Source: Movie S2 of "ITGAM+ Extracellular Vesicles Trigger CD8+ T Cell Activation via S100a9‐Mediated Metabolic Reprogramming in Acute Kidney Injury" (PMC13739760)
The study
The authors study extracellular vesicles (EVs) in acute kidney injury in mice, caused by clamping the renal pedicle and then restoring blood flow, and ask how EVs from ITGAM+ myeloid cells relate to CD8+ T cells.

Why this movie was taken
Live imaging of kidney slices from CD63-PAGFP reporter mice, in which Itgam-iCre turns on CD63-PAGFP so that EVs from ITGAM+ cells carry green PA-GFP. From the caption number and text this is the sham-operated control (same surgery, no clamping); the frames carry no label to confirm it. Red: anti-LYVE1, lymphatic vessels. Yellow: anti-CD8a, CD8+ T cells. Green: PA-GFP. Antibodies were injected intravenously 2 h before harvest; 25 µm vibratome slices were kept at 37°C for 2 h before confocal imaging. The methods give 1 µm z-steps over 0–25 µm, one stack every 5 min for 100 min; how the 40 frames map onto this is not stated. One panel, no clock or scale bar visible.

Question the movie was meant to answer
Where are the CD8+ T cells relative to lymphatic vessels over time, do they change position, and is any green EV signal seen?

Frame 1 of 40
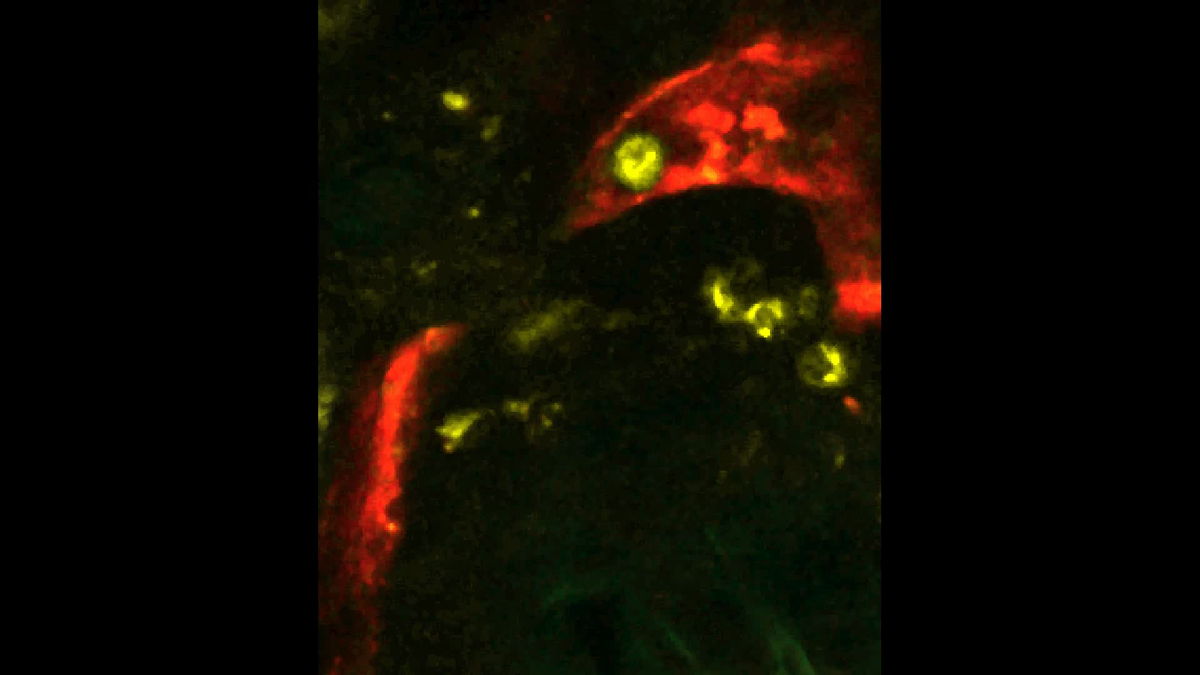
Kidney lymphatics drain interstitial fluid and carry immune cells toward the draining node; they are known to run mainly alongside the larger arteries and veins. Here LYVE1 outlines two stretches of lymphatic endothelium: a broad vessel arching around an unlabelled space, possibly a neighbouring blood vessel or tubule, and a narrower one cut along its length. The brighter LYVE1 clumps within the broad vessel could be folded wall or LYVE1+ macrophages.

CD8+ T cells normally patrol the kidney in small numbers. One round cell sits within the outline of the broad lymphatic, against or near its wall, though a single view cannot separate lying inside the lumen from lying over it. Several others lie outside, some with CD8 in a ring and bright patches, as expected of a surface receptor that antibody may have clustered. The smaller, irregular CD8 signals could be cells cut by the focal plane, or debris. Because the antibody was given intravenously, some of these cells may be in capillaries.

The experiment asks whether T cells shift relative to lymphatics and whether ITGAM+ cell EVs appear near them. In this presumed sham kidney, I see no distinct PA-GFP puncta or labelled T cells, only faint fibrous signal away from the lymphatics, probably tissue autofluorescence. Movement cannot yet be judged.

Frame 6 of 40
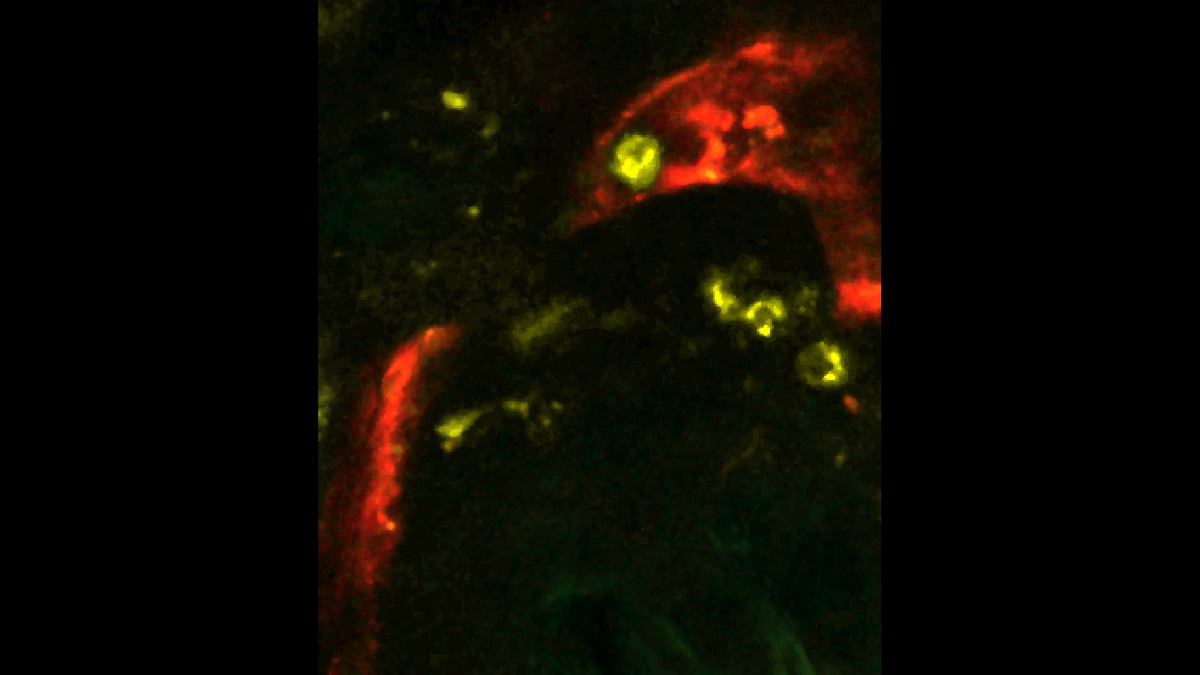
The CD8+ T cells hold their positions over this interval. The round cell within the broad lymphatic's outline keeps its place beside the LYVE1+ wall, and the ring-shaped cells outside keep their spacing from the vessel and from one another. None elongates or extends a leading edge, as crawling T cells typically do. They may be adherent or resting, but slicing, antibody binding or poor viability could also stop them. Without a known frame interval, their stillness cannot be turned into a speed.

LYVE1 label dims by roughly a fifth to a third along the vessel walls, almost without interruption from frame to frame, while CD8 loses only a few per cent and the vessel outlines stay put. Bleaching of the anti-LYVE1 dye is the likeliest cause, since the endothelium itself does not change shape. CD8 patches in the lymphatic-associated cell change slightly in shape, which could be receptor movement or a slightly different optical section. No PA-GFP puncta appear on or near the T cells, and the faint fibrous signal persists, still consistent with autofluorescence.

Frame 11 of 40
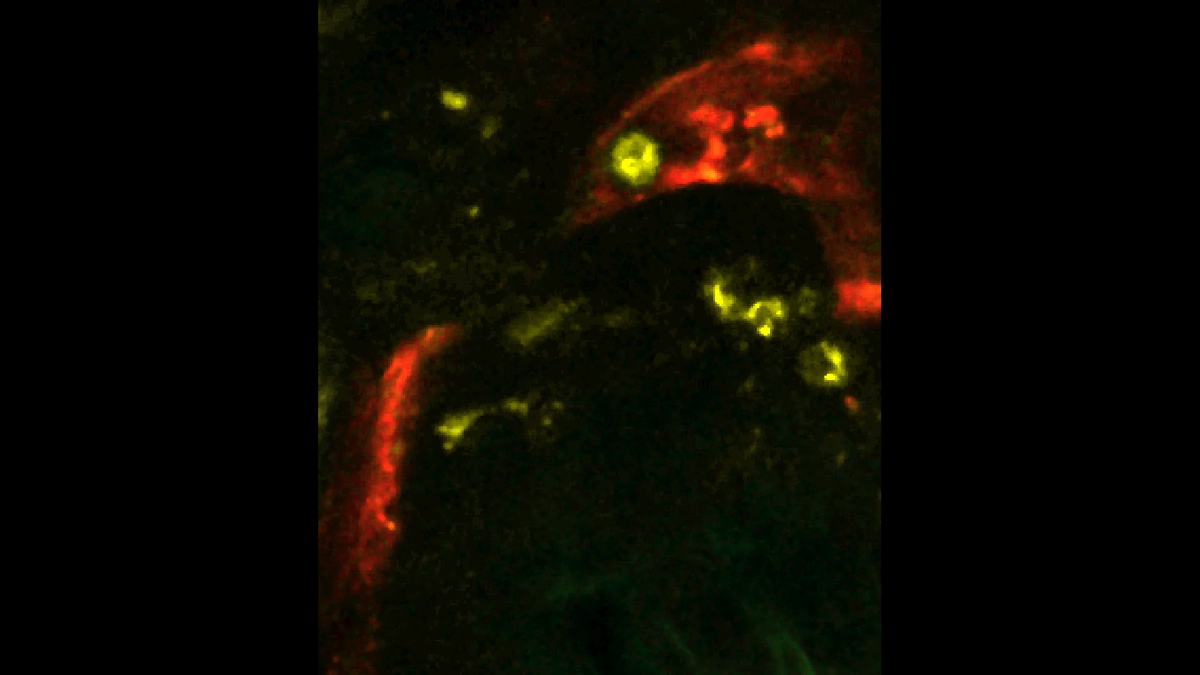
The CD8+ T cells again stay almost put: the round cell beside the LYVE1+ wall shifts by only about a twenty-fifth of its diameter relative to the tissue, too little to call migration, and the cells outside keep their distances from both vessels. What changes is within the lymphatic-associated cell, where the bright CD8 patches shift over several frames from a tick-like shape to a broken ring while its outline stays round. Its membrane may be ruffling or the cell turning in place, with no net crawling, but a slightly different slice through a patchy surface would look similar. The outer ring-shaped cell, by contrast, keeps its CD8 concentrated on the same side, so there is no sign of it repolarising.

LYVE1 keeps fading smoothly, with the diffuse vessel signal now at about half its starting level, while the clumps and wall keep their shape and the CD8+ cells stay equally sharp. A steady loss in one label without loss of focus favours bleaching over focal drift or lymphatic remodelling. PA-GFP puncta remain undetected near the T cells or vessels, which does not exclude EVs too small or dim to register.

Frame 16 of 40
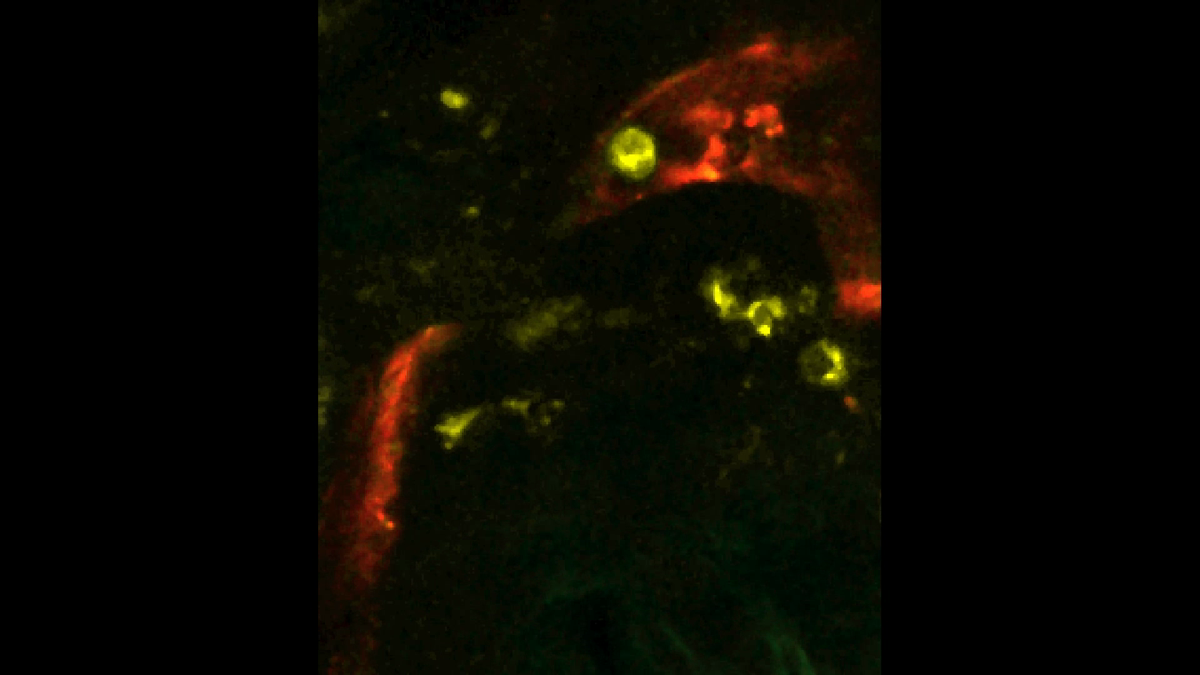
The T cell within the broad lymphatic's outline now starts to move, and its CD8 signal reorganises at the same time. From about frame 12 to 13 it shifts obliquely toward the outer arched wall, covering about an eighth of its diameter by frame 16 relative to the surrounding tissue, while the nearby LYVE1 clumps and the CD8+ cells outside hold still. Movement of this cell alone points to displacement within the vessel region rather than slice drift. It stays round with no leading edge, so a loosely held cell settling or rolling fits at least as well as crawling.

Over the same frames the patches of its broken ring merge into a bright crescent on the side facing away from that wall. Live T cells are known to gather antibody-crosslinked receptors into a cap by actin-driven flow, so this may be capping; rotation or a change in the cell's depth could look the same, and a cell that rolls would show both the shift and the new pattern.

The outer CD8+ cells keep their brightest patches. Diffuse LYVE1 dims further without vessel remodelling, and I see no convincing PA-GFP puncta near the T cells.

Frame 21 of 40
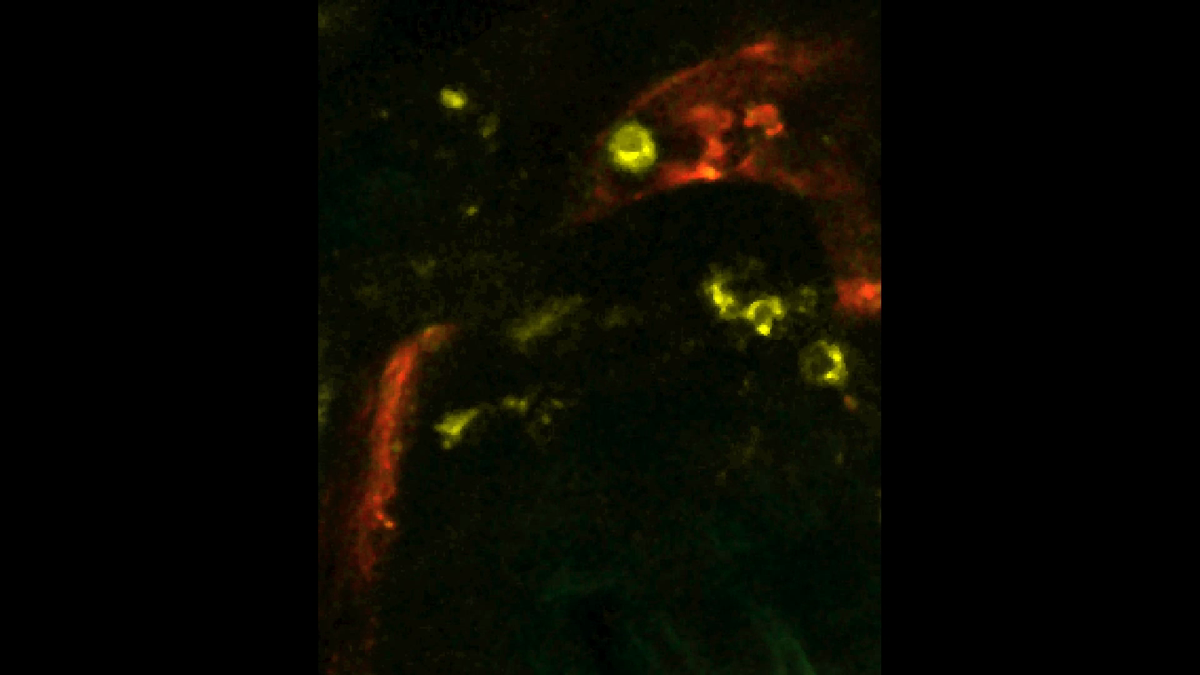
The T cell within the broad lymphatic's outline keeps moving toward the outer arched wall but more slowly, by about a twelfth of its diameter, while the adjacent LYVE1 clumps and the CD8+ cells outside hold their places. The gap that separated it from that wall, about a quarter of its diameter at the start, can no longer be resolved, though the wall label is now dim. The cell has probably come up close to the endothelium. It remains round, with no leading edge or trailing uropod, so a loosely held cell settling or slowly rolling still fits at least as well as active crawling.

Its CD8 crescent has spread up one side into a thicker, uneven ring around a dimmer centre. Capping usually tightens receptors toward one pole, so this weakens that idea and favours turning or a change in the cell's depth.

LYVE1 loses a further fifth to a third of its signal with vessel shape preserved, and I still see no PA-GFP puncta near the T cells or lymphatics.

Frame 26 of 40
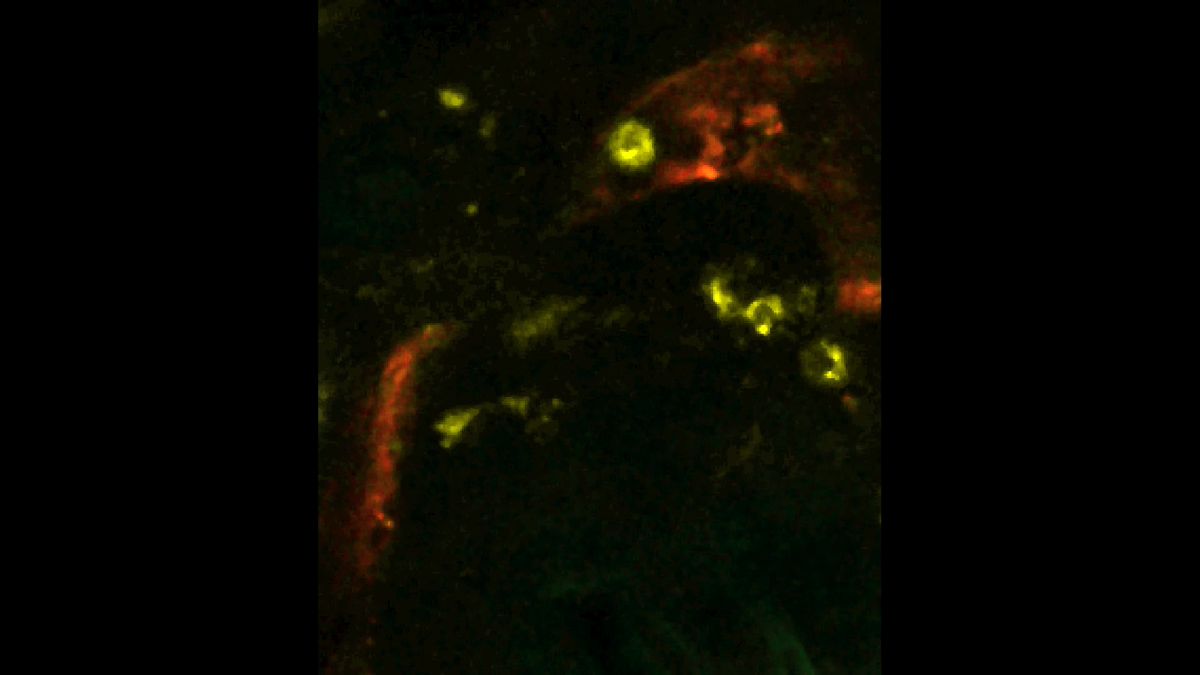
The T cell within the broad lymphatic's outline is slowing to a stop: it creeps about a twentieth of its diameter further toward the outer arched wall, less than in either of the two preceding intervals, with almost all of this before frame 26. A steady slowing as it reaches the wall fits a cell that has met the endothelium or an adhesive contact, although whatever was carrying it may simply have eased. The displacement therefore looks like a brief settling rather than sustained migration, and the cell still shows no leading edge.

Its CD8 signal remains a ring with the brightest crescent on the side away from that wall. The crescent does not tighten into a compact cap, so slow turning or a small change in depth still fits better.

The CD8+ cells outside keep their positions and brightest patches, and both lymphatics keep their shape as LYVE1 fades. A faint speck at the narrow lymphatic's edge, present since the first frame, stands out more now that the surrounding LYVE1 has dimmed. It has not newly arrived, and while LYVE1 still overlaps it, PA-GFP and CD8 are hard to separate there, so EV signal near the T cells or vessels remains unproven.

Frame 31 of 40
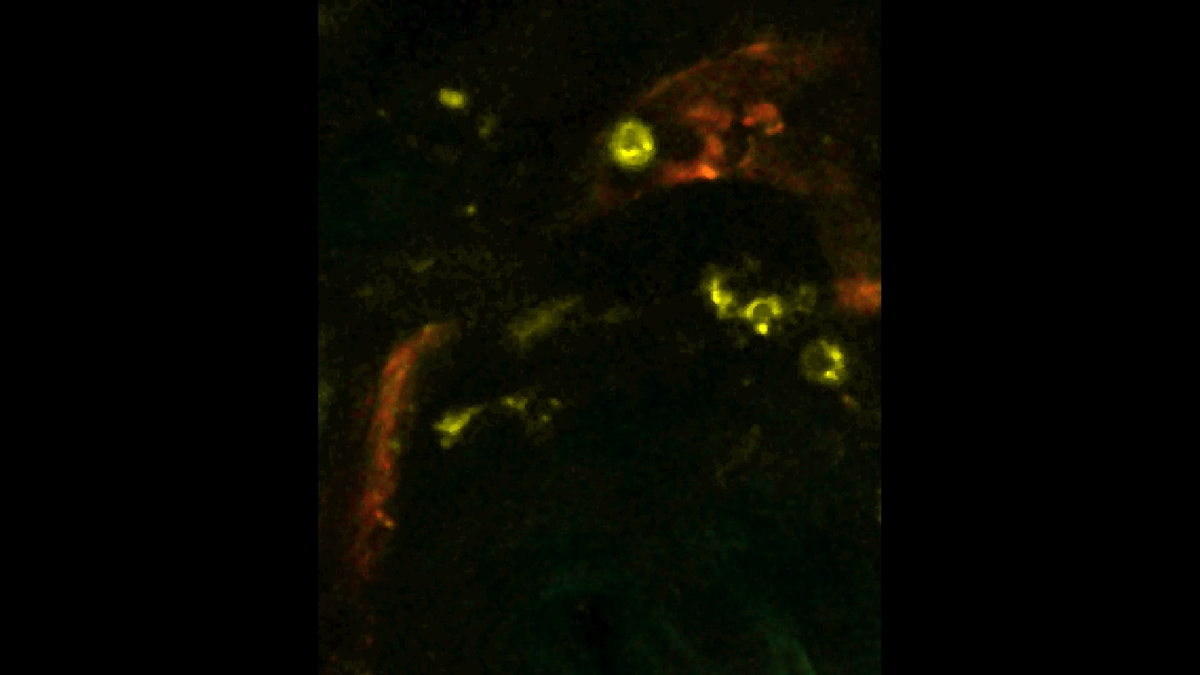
The T cell within the broad lymphatic's outline is now essentially stationary: relative to the tissue it moves no more than frame-to-frame jitter. This is its first still interval since it began to shift, and it supports a cell that has settled, whether held by adhesion, confined or simply inactive; it still has no leading edge.

Its CD8 rim becomes more even, and the bright crescent flattens into a short band lying slightly inside the cell's edge, with dimmer CD8 beyond it. A patch moving from the rim onto the face of the cell would look like this, so slow turning or a small depth change still fits better than a tightening cap.

The CD8+ cells outside keep their places and bright patches. LYVE1 drops by a further sixth to a third without a change in vessel shape. The faint speck at the narrow lymphatic's edge holds its place and brightness while the LYVE1 around it falls, and it appears with the CD8 channel's signature rather than that of PA-GFP alone. It is therefore more likely a fragment or process of a CD8+ cell than an EV. I see no clear PA-GFP puncta near the T cells.

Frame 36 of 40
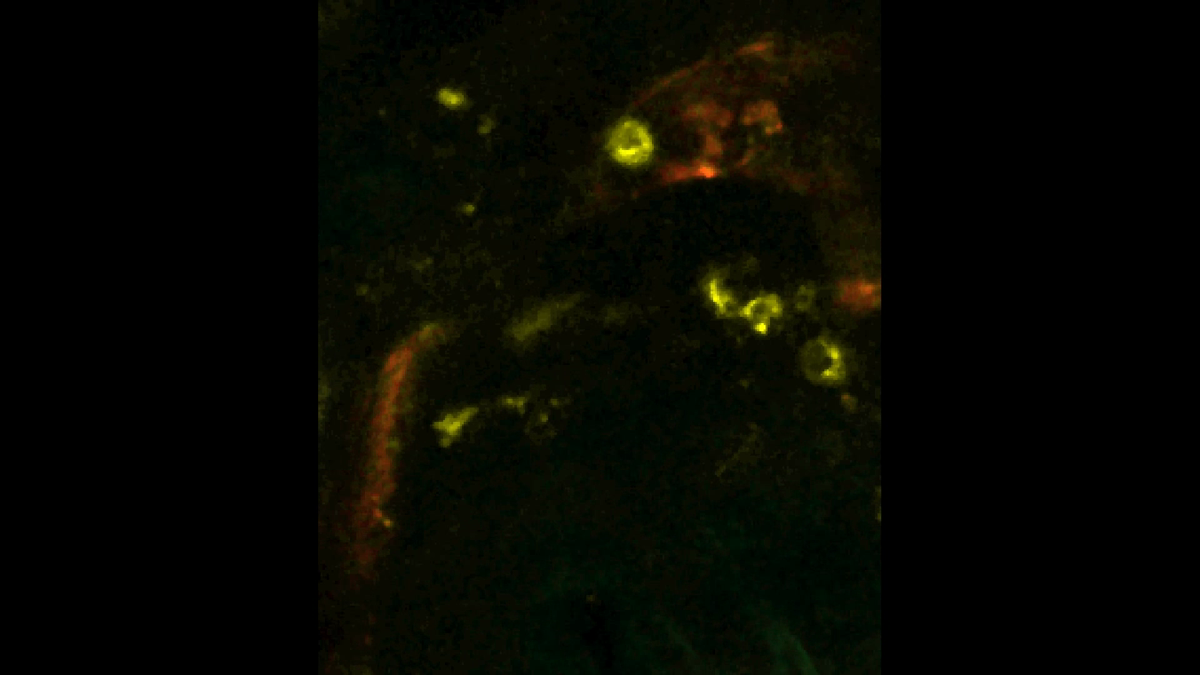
The T cell within the broad lymphatic's outline stays settled beside the wall, making this a second interval without displacement beyond jitter. Its CD8 pattern is also nearly stable: the short bright band persists with a dim pocket on the side toward the wall, and the outline stays round and about the same size. The reorganisation seen while the cell was moving has therefore largely ended with the movement, as expected if the cell was turning as it settled, although a change in depth that has also stopped would look alike.

The larger ring-shaped cell outside keeps its hollow centre and one-sided CD8 patch. A faint small CD8 ring near the LYVE1 patch is clearer in some frames than others, as expected from focus or noise. Far from both lymphatics, within the faintly fibrous tissue, a tiny CD8-channel spot brightens abruptly at frame 33 and dims to about half by frame 36. It lacks the signature of PA-GFP alone, so it is more likely a labelled fragment passing into focus than an EV.

LYVE1 dims in place, with no vessel remodelling. I see no PA-GFP puncta attributable to EVs near T cells or lymphatics.

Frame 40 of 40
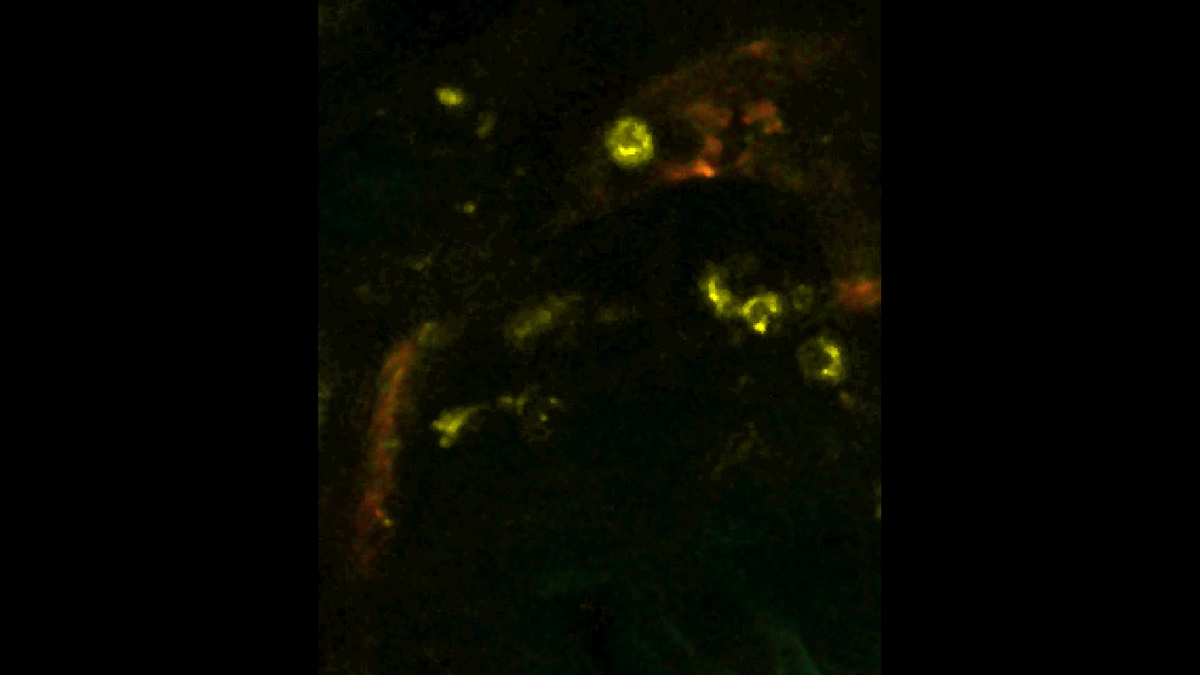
The CD8+ T cells finish the movie where they were at frame 36. The lymphatic-associated cell stays round and in place at the tapering end of the broad vessel, where the LYVE1 outline is too incomplete to prove it is inside the lumen. Its CD8 looks slightly patchier around the persistent bright band and dim pocket, with no clear inward redistribution, so receptor internalisation is not shown. The outer arched wall has lost most of its LYVE1 label and is hard to trace, while the CD8+ cells remain sharp; this points to bleaching rather than endothelial change. The tiny CD8-channel spot in the fibrous tissue flickers and is almost gone.

Over the whole sequence, this cell moved only about three tenths of its diameter, nearly all of it between frames 11 and 26, and the others kept their distances from both lymphatics. I saw no T cell enter, leave or travel along a vessel, and no convincing PA-GFP puncta. This fits a quiet sham kidney with little detectable EV signal, but one field cannot separate physiological rest from slice-impaired motility, nor show that EVs control T-cell movement.

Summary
Lymphatic endothelium gives immune cells a route out of the kidney, and CD8+ T cells normally patrol the organ in small numbers. In this presumed sham slice, one round CD8+ cell lies within the outline of a broad LYVE1+ vessel; the others lie outside both lymphatics. Between frames 1 and 11 all nearly hold their places. From about frame 12 the lymphatic-associated cell shifts obliquely toward the outer arched wall and slows steadily, by about an eighth of its diameter to frame 16, a twelfth to frame 21 and a twentieth to frame 26, then stops. Its net movement is about three tenths of its diameter once slight tissue drift is allowed for, and the initial gap to the wall is no longer resolved by frame 21. Its CD8 pattern changes from patches (frames 1–11) to a crescent (16), an uneven ring (21) and a short bright band beside a dim pocket (31–40). The outer cells largely keep their CD8 patterns. LYVE1 fades smoothly throughout, to under a tenth of its starting level along most of the walls, without vessel remodelling. The frames carry no clock, so these events cannot be given minutes; if the sequence spans 100 min, this movement is far slower than typical T-cell crawling.

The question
The movie answers this partly. One CD8+ T cell stays associated with the broad lymphatic, and the rest stay outside, keeping their spacing from the vessels (compare frames 1, 21 and 40). Only the lymphatic-associated cell moves convincingly, briefly and over less than its own diameter (frames 11–26). No cell visibly enters, leaves or travels along a lymphatic. I see no convincing PA-GFP puncta in any frame, only faint fibrous and diffuse signal that is probably autofluorescence; a persistent speck at the narrow lymphatic and a brief spot in the tissue (brightest at frame 33) both look like CD8 label. A single view cannot prove that the cell is inside the lumen. Small or dim EVs could be missed, and PA-GFP stays dark unless photoactivated, a step the background does not describe. Without a viability check stillness may reflect slicing. An EV effect on T cells cannot be judged from this movie alone.

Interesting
First, the lymphatic-associated cell rearranges its CD8 far more than the outer ring-shaped cell does, mostly while it is moving. It could be turning as it settles, changing depth or moving antibody-bound CD8. Confidence in the difference is moderate, in its cause low. Full z-stacks with a second membrane dye and monovalent Fab labelling would separate these.

Second, only this cell shifts and then slows to a stop as it reaches the wall (frames 11–31). It may be loosely held in a lumen until it meets the endothelium. Confidence is high for the shift, low for the explanation. Three-dimensional tracking with a lumen tracer would test it, as would blocking CCR7 or adhesion molecules; ICAM-1 is a weaker candidate here, since lymphatic vessels in skin, lung and pancreas of naive mice were found to lack it [PMC10452152].

Third, LYVE1 falls by about nine tenths along most vessel walls while CD8 loses only about a quarter to two fifths. The clump nearest the T cell keeps about a quarter of its LYVE1, whereas the neighbouring clump fades like the walls; part of the difference may come from display saturation at the start. Bleaching is most likely. LYVE1 shedding is possible and has been linked to MMP9 in injured, fibrotic kidneys [PMC13041691], and the clumps could be macrophages or folded endothelium. Confidence in the fading is high, in any biology behind it low. Unilluminated control slices, an MMP9 inhibitor, and PROX1 with F4/80 staining would distinguish these.

